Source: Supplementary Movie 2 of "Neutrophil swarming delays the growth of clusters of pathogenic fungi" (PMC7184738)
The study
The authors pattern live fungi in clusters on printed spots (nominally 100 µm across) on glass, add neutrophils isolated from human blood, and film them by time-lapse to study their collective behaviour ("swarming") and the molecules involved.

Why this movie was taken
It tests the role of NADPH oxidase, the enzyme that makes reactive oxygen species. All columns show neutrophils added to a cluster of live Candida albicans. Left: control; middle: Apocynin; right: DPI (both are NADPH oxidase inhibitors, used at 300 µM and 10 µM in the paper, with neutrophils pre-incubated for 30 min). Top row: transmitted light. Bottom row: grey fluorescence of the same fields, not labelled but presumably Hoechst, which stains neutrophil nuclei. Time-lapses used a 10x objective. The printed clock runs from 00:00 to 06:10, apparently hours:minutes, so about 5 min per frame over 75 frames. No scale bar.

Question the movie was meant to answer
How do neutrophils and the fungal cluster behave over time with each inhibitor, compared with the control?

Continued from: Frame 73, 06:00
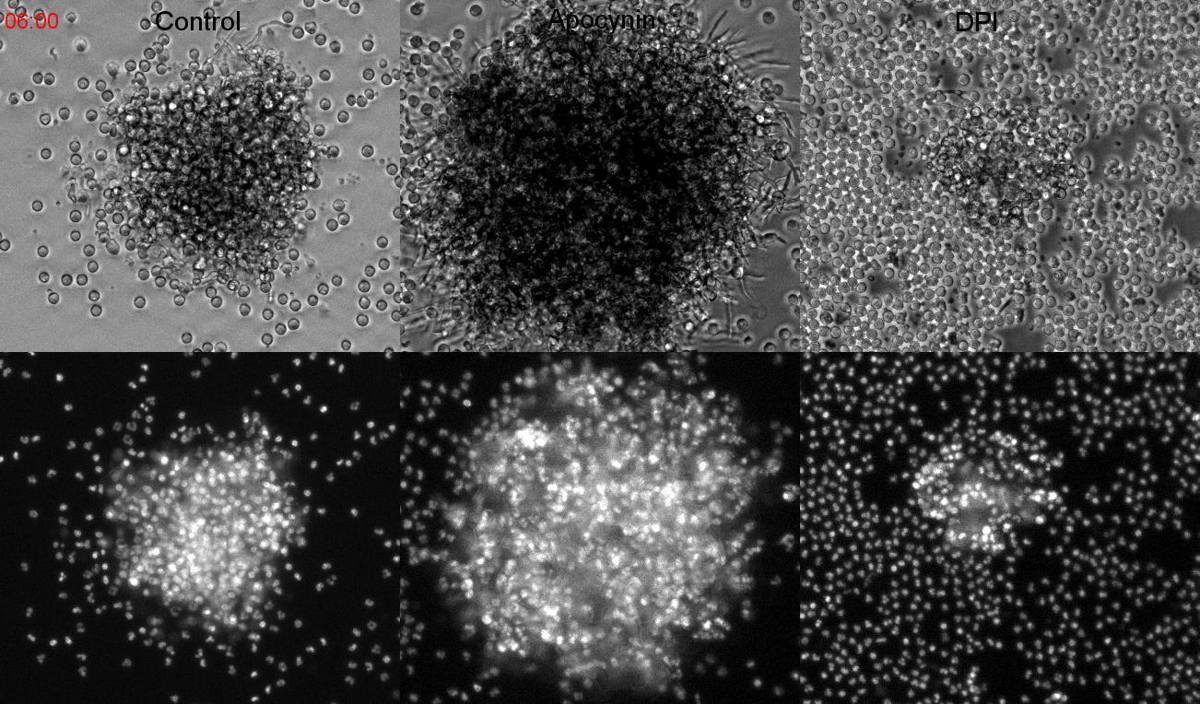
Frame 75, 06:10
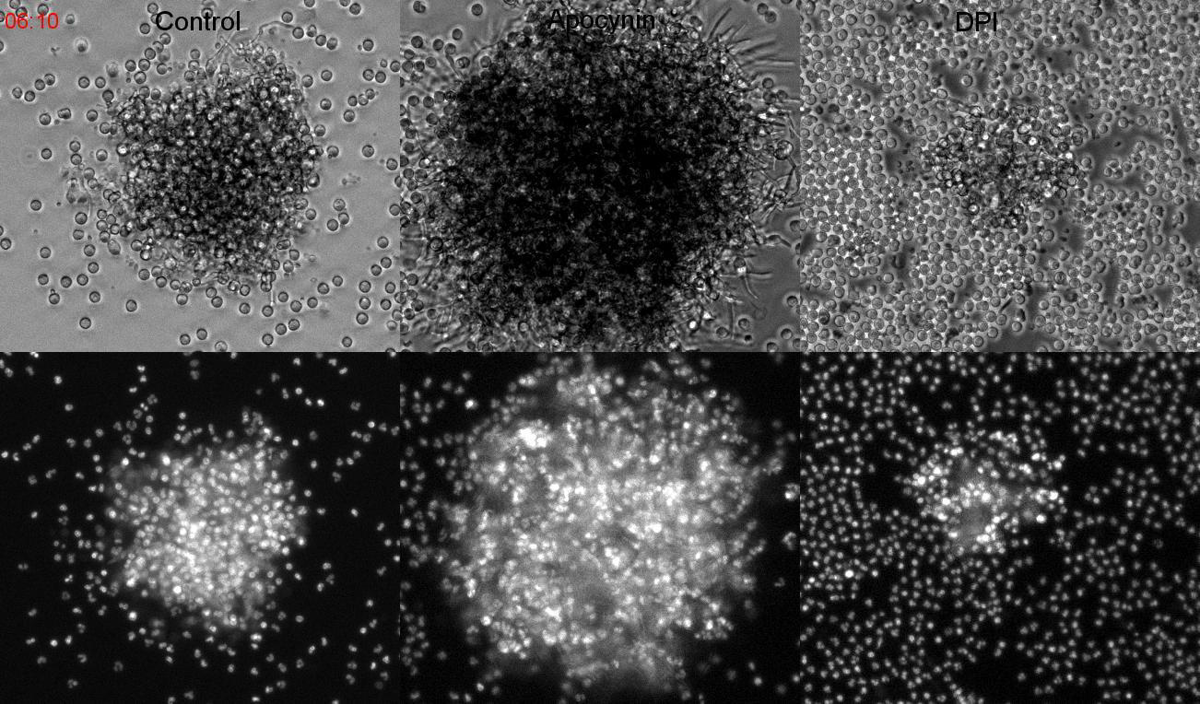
The three outcomes are essentially settled: no swarm gains or loses ground visibly in these last ten minutes. Control neutrophils keep their compact mass over the fungi, with only fine threads at its edges and round, unrecruited neighbours. Candida's hyphal fringe persists around the apocynin-treated swarm without drawing a new wave, so its large, late accumulation of cells still fails to contain the fungus.

DPI-treated neutrophils keep shuffling within their cluster. The bright rim loosens, so it was a passing arrangement rather than a stable shell, while the haze stays in place. One carpet nucleus becomes conspicuously bright, perhaps a condensing, dying cell or two overlapping nuclei.

Overall, apocynin delayed swarming and was followed by fungal escape, whereas DPI hastened initiation but did not allow maintenance. In other work, losing oxidase activity gives larger but less effective swarms (PMC12256248); the apocynin swarm ends that way, the DPI swarm does not. Such different outcomes argue against one shared oxidase effect, though off-target actions, unequal fungal load and single fields without ROS measurements leave the cause open.

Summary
Human neutrophils that meet a *Candida* cluster too large to engulf are known to relay attractants such as leukotriene B4 and seal it together, while the yeast can escape by forming hyphae. Here, neutrophils start scattered around packed yeast (00:00). DPI-treated cells converge first, control cells 5–10 min later, and both compact into dense masses by 00:30. The control swarm tightens until about 01:20, then slowly widens, by roughly half or more by 06:10, drawing in neighbours mainly before 03:30; only a few thin, probably hyphal, threads leave its edges, from about 02:40. The DPI swarm loses about half its area and over half its nuclear signal by 01:20, as cells refill the surrounding carpet, and thins to a loose cluster by 03:30. Its neutrophils keep moving, but the carpet never converges again. Apocynin-treated neutrophils form an even carpet, then a patchy network over the fungi (01:20), and swarm only from about 01:35. Their swarm becomes the largest, yet probable hyphae project from its margin from about 02:25, are widespread by 03:30 and form a fringe by 06:10.

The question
The movie partly answers it. Compared with the control's early, lasting and mostly containing swarm (01:20, 03:30, 06:10), apocynin delays swarming by over an hour and is followed by clear hyphal escape despite heavy neutrophil cover (01:20, 03:30, 05:10). DPI gives a faster, heavier first swarm (00:30) that soon dissolves and is not replenished (01:20, 03:30); extensive hyphal growth is not seen, although a fixed, nucleus-free filament from about 04:30 is probably a hypha (05:10). Behaviour is therefore clearly described, but the role of NADPH oxidase is not settled: the inhibitors act differently, ROS and killing are not measured, each condition is one field, and the DPI patch starts sparser (00:00). Other work links oxidase loss to larger but less effective swarms (PMC12256248), which only the apocynin swarm resembles.

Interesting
1. Apocynin-treated neutrophils wait, then polarise almost together and fill the swarm at close to the control's pace. This could be a relay crossing a threshold, as fungal stimulus rises or inhibition fades. The delay is clear, its cause a guess. Sample leukotriene B4 and ROS over time, add the attractant early, and vary dose and fungal load.

2. DPI-treated neutrophils leave their swarm although it formed fastest. A quiet carpet is not itself abnormal: in the paper's other movie an untreated swarm persists within a round, unconverging carpet. What differs is the dissolution. Cells may lose retention signals or adhesion, or too little fungus may remain. The loss is fairly certain, the cause is not. Match fungal loads, track cells, add fresh attractant, and compare oxidase-deficient neutrophils from chronic granulomatous disease donors.

3. Hyphae lengthen around the apocynin swarm without a second wave. Exhausted attractant, desensitised neutrophils, poor recognition of hyphae or too few cells could explain this; neighbours fell to roughly a tenth of their peak number, partly because the swarm took up their space. Add fresh neutrophils at 04:00 and label the fungi and β-glucan.

